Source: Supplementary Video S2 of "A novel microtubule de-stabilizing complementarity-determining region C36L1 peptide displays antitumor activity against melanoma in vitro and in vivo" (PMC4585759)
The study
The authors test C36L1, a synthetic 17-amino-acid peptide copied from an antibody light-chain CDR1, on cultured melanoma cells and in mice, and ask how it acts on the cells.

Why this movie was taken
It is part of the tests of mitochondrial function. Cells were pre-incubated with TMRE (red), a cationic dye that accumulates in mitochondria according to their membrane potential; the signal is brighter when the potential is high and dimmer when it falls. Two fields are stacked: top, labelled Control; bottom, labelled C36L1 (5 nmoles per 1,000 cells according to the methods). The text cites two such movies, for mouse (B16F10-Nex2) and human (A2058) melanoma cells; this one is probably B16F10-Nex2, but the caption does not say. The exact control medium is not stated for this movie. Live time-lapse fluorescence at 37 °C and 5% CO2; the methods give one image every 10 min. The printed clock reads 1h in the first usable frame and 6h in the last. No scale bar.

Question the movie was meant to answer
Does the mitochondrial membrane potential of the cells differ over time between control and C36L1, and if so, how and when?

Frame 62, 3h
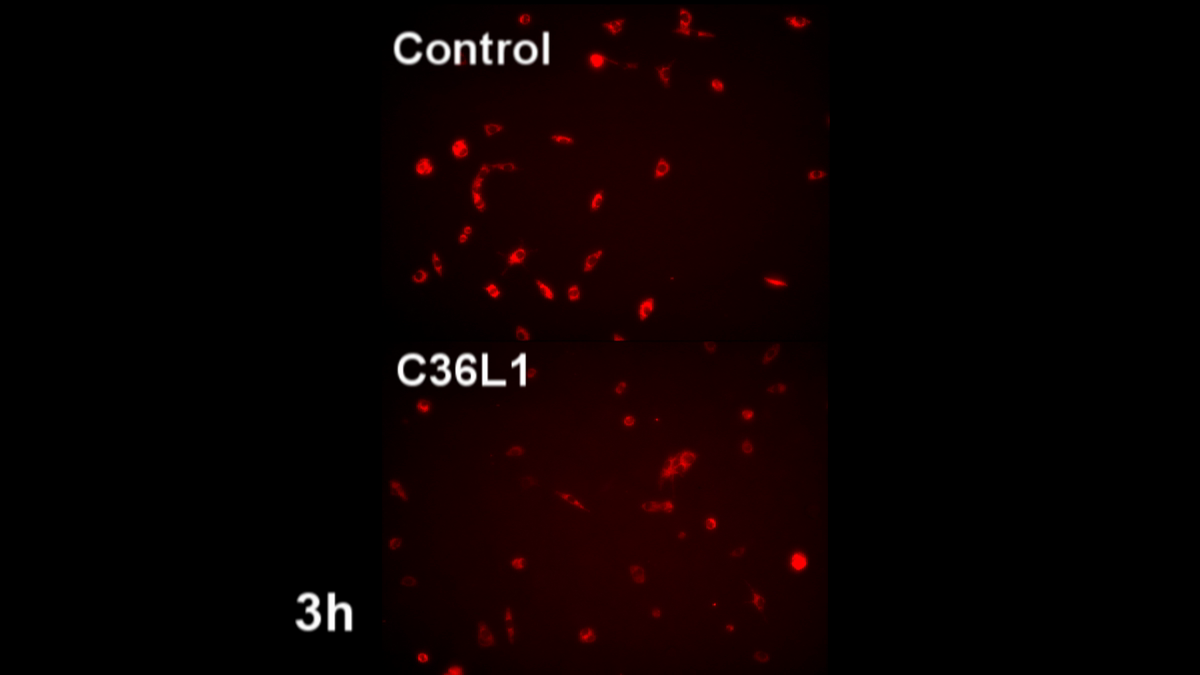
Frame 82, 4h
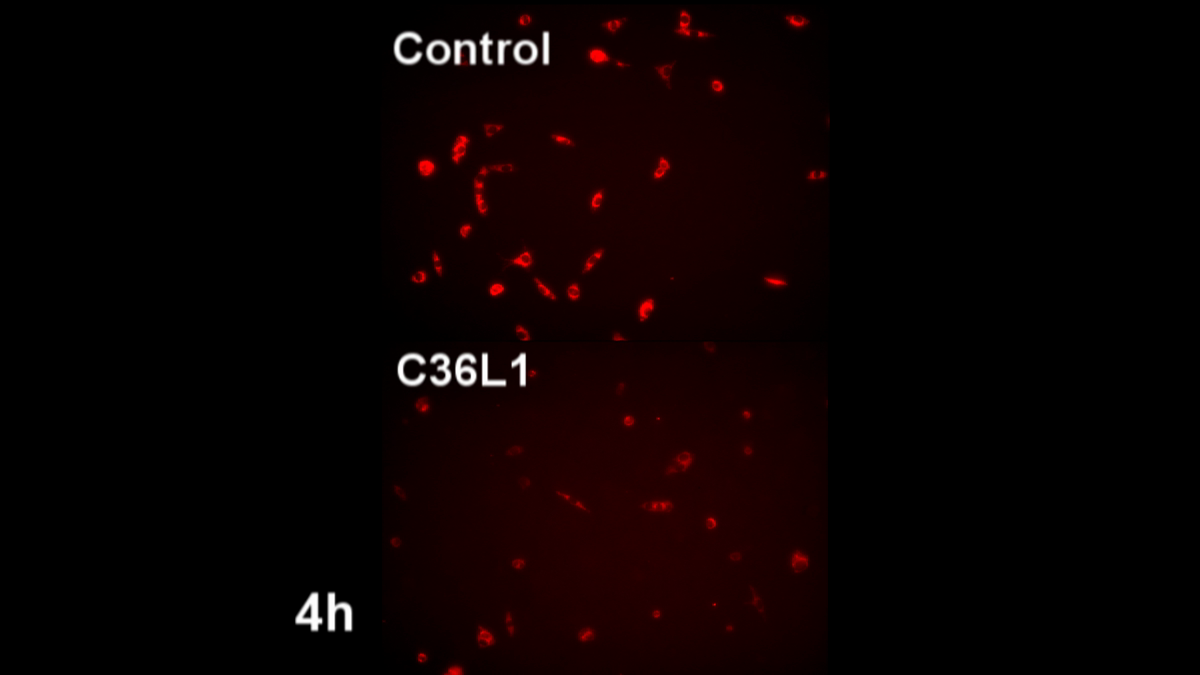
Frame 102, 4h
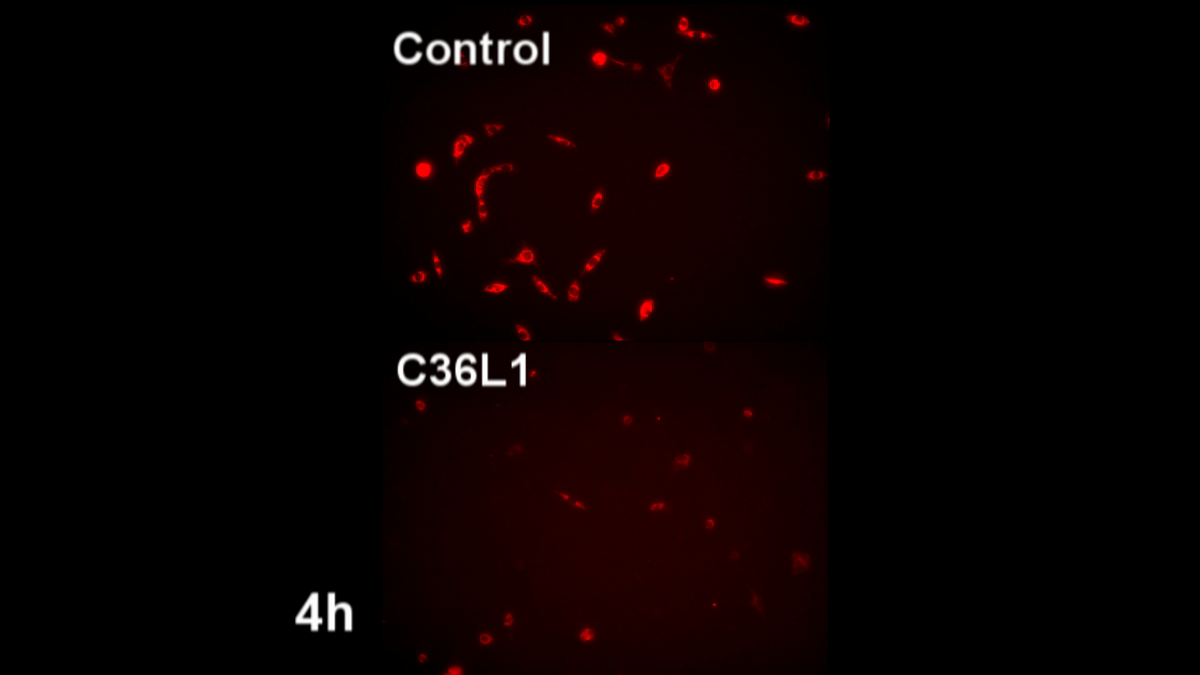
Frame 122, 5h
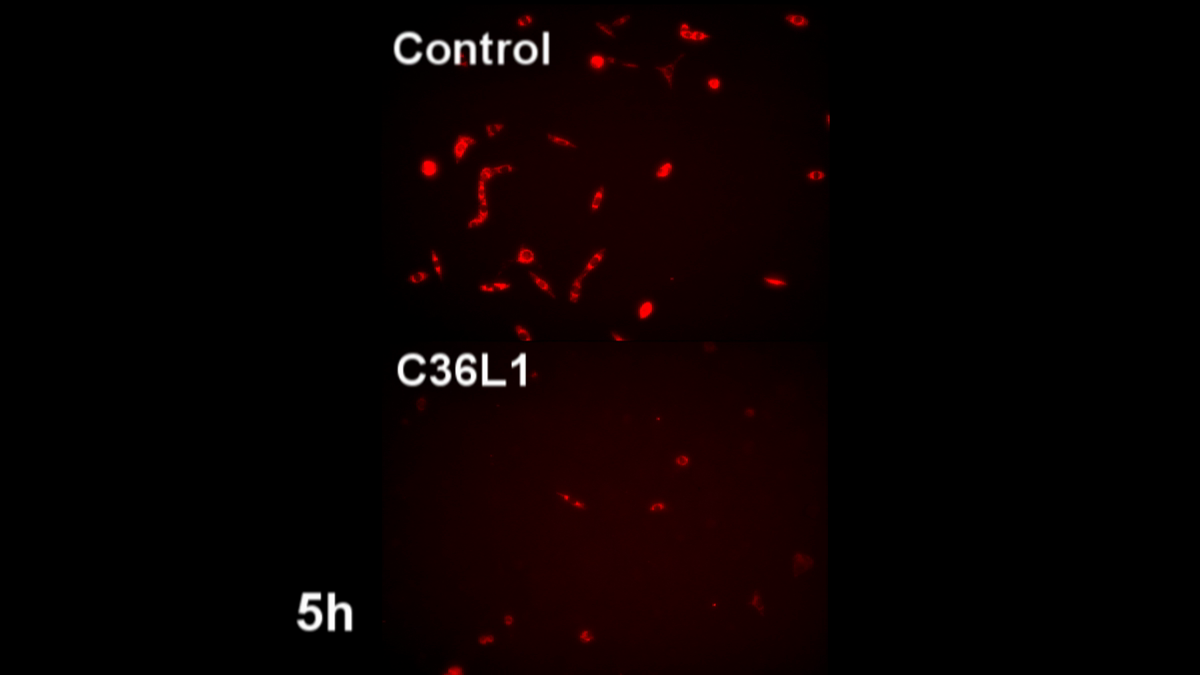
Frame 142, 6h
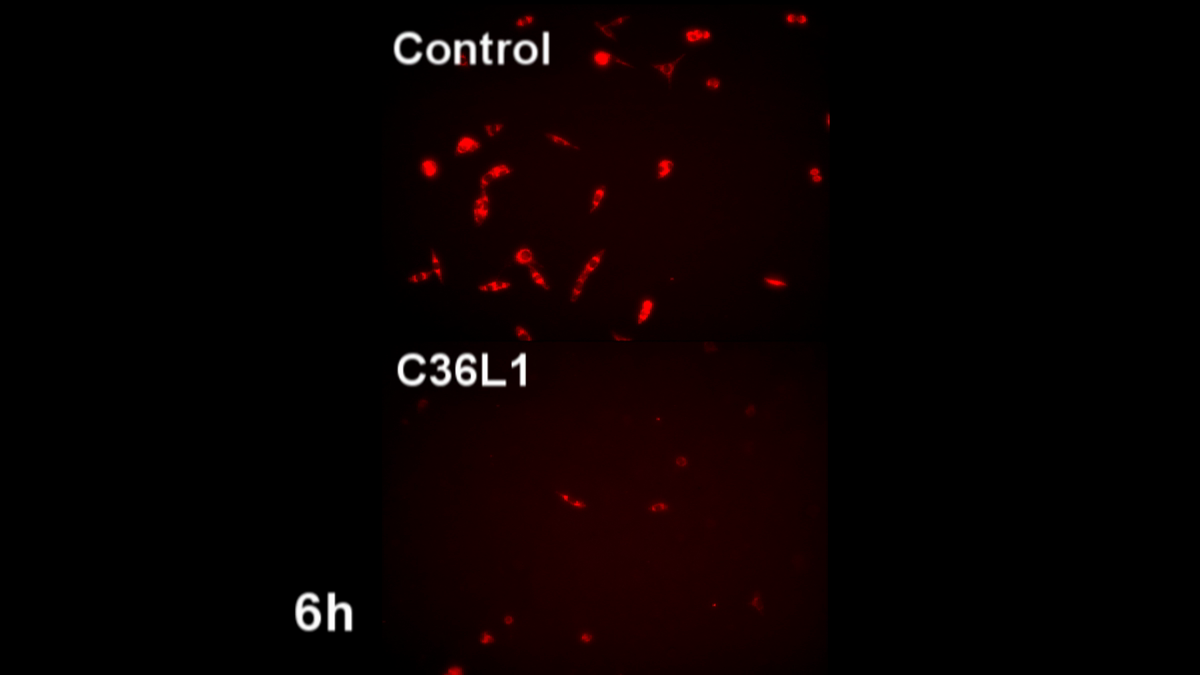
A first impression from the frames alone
Control cells that split into two bodies repeatedly close up again into one outline. Seen: four control cells round up, become two equal bodies, then return to a single compact or oval outline within a few displayed images (split near frames 58, 76, 76 and 129). The former star-shaped cell later elongates and shows more than one dark gap in its TMRE. Established: daughters can re-adhere and overlap after division, or a cleavage furrow can regress and leave a binucleate cell. Inference: re-closing in nearly every followed case is striking for an untreated population. If furrows are regressing, TMRE loading, illumination or a polyploid-prone line may be impairing cytokinesis, and the control would not be a fully unperturbed baseline.

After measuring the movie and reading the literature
Most divided control melanoma cells close together again
In the untreated field of one movie, 6 of 9 dividing melanoma cells became two bodies and then lay under one outline again, but only mitochondria are stained, so touching daughters and failed divisions cannot be told apart.

What is not tested comes first: the movie has no membrane or DNA label, and the paper's movies have no dye-free or low-light arm of this assay. Whether re-closing cells are two touching daughters or one binucleate cell, and what causes it, cannot be settled here.

What is seen: melanoma cells in the untreated field round up, pinch into two bodies, and in 6 of 9 divisions lie under one outline again 3-12 images later, about 18-72 minutes by the printed clock. This includes all 4 cells the first reader named. One pair stays two spread cells, one lumps with a neighbour, and one is still two-lobed at the end. The width measure shows a clear waist in only three of the six; the others rest on solidity and the eye. It also dips again later in the spindle, ring and star cells, so the closing is not a clean, permanent change.

What it might mean: TMRE shows mitochondria. In one measured case the spindle pair ran into neighbouring chain cells and these too came under one outline, so one outline is not proof of one cytoplasm. The ring and (718,87), however, close smoothly around what looks like one dark hole with no neighbour pushing, and furrow regression remains open for them. Dark gaps cannot count nuclei, since undivided cells show a gap between two bright caps. For the same reason, the star cell's apparent return to two bodies near frame 120 is weak evidence.

Does the imaging matter? In the dye-free movie S1, none of about a dozen legible control divisions clearly re-rounded into one body. That fits an effect of dye and light, but mode, density and timing differ. Against it, the control TMRE signal rises about 2.2-fold, cells keep entering mitosis, and object number, size and area in this control field stay flat, so I withdraw the idea that the field contracts as a whole. Clumping is measured only in the other cell line.

The paper's Fig. 3B plots field intensity only, and the text does not mention this behaviour. The nearest paper I opened shows late furrow regression in hepatocyte organoids (PMC11090133), at 5-8% of M phases. What is left as new is a count in one field.

My reading: contact or overlap for most of the six, about 50%; regression in at least half, about 35%. Nothing here alters the paper's C36L1 result. Histone plus membrane label, with and without TMRE at matched light, would decide.

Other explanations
1. Furrow regression giving binucleate cells (about 35% that it explains at least half of the 6). For: smooth re-closure, two notches in the late ring cell, several gaps in the star cell, and a fitting delay (0.5-2.5 h in hepatocyte organoids, PMC11090133). Against: 1 of 9 pairs finishes as two cells, unrelated cells can look merged, the known rate there is 5-8%. Test needed: nuclei per membrane-bound cell. Cannot be run.

2. TMRE plus light as the cause, by either route (about 30%). For: S1 without dye differs (0 of about 12); TMRM, a close relative, is a photosensitiser (PMC8533469). Against: control TMRE rises about 2.2-fold (partly saturated), cells keep entering mitosis, S2 control does not contract overall, and S1 differs also in imaging mode, density and timing. Test needed: dye and light-dose arms. None in the paper's movies.

3. A polyploid-prone line (about 5%). S1 control grows to confluence and its daughters spread. Fig. 4E's 41% G2/M does not measure binucleation.

4. Display or compression artefact alone (under 5%). Merging runs over several distinct images; but limited resolution and saturation can hide a thin gap.

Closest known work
Nearest opened: PMC11090133 (passages). Furrows complete, then regress after 0.5-2.5 h in 5-8% of M phases in human hepatocyte organoids. Same: delayed re-closing. Differs: labelled membrane and nuclei, other cell type, low rate. Left as new here: only the count, 6 of 9 TMRE-loaded control melanoma divisions ending under one outline, mechanism unknown.

PMC4910772 (opened, passages): nanotube-induced binucleation in MDA-435 cells. Same: failed cytokinesis on film. Differs: physical obstacle, labelled chromosomes.

PMC10620154 (opened; no match for cytokinesis, binucle or furrow; abstract): strong light prolongs mitosis. Differs: no TMRE, no regression in what I read.

PMC8533469 (opened, one passage; abstract): TMRM as photosensitiser in glioblastoma. Same: dye family and light. Differs: cell killing; no match for mitosis or cytokinesis.

PMC6702736 and PMC5823655 (abstracts only): in detached fibroblasts abscission stalls, and some become binucleate after re-adhesion. Same: sisters can stay joined. Differs: suspension, fibroblasts.

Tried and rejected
Rejected on rechecking: field-wide contraction as the reason; S2 control object count, area and occupied fraction are flat. S3 control does clump (fraction 0.303 to 0.224, median object 221 to 1106 px), but it is another cell line, much denser, with changing display scale. Also downgraded: the star's second separation as proof of two cells.
A first mitosis detector on S1 found nothing (threshold too high); a lower one gave 63 candidates with duplicates, 26 viewed. S2 C36L1 counts after frame 110 were discarded (background picked up). C36L1-field crops were badly centred, so there is no division count for that field. The waist ratio misses compact pairs. A second rounding of (718,87) at 107-125, followed by dimming and two caps, is too ambiguous to call. Counting nuclei from dark gaps was rejected.

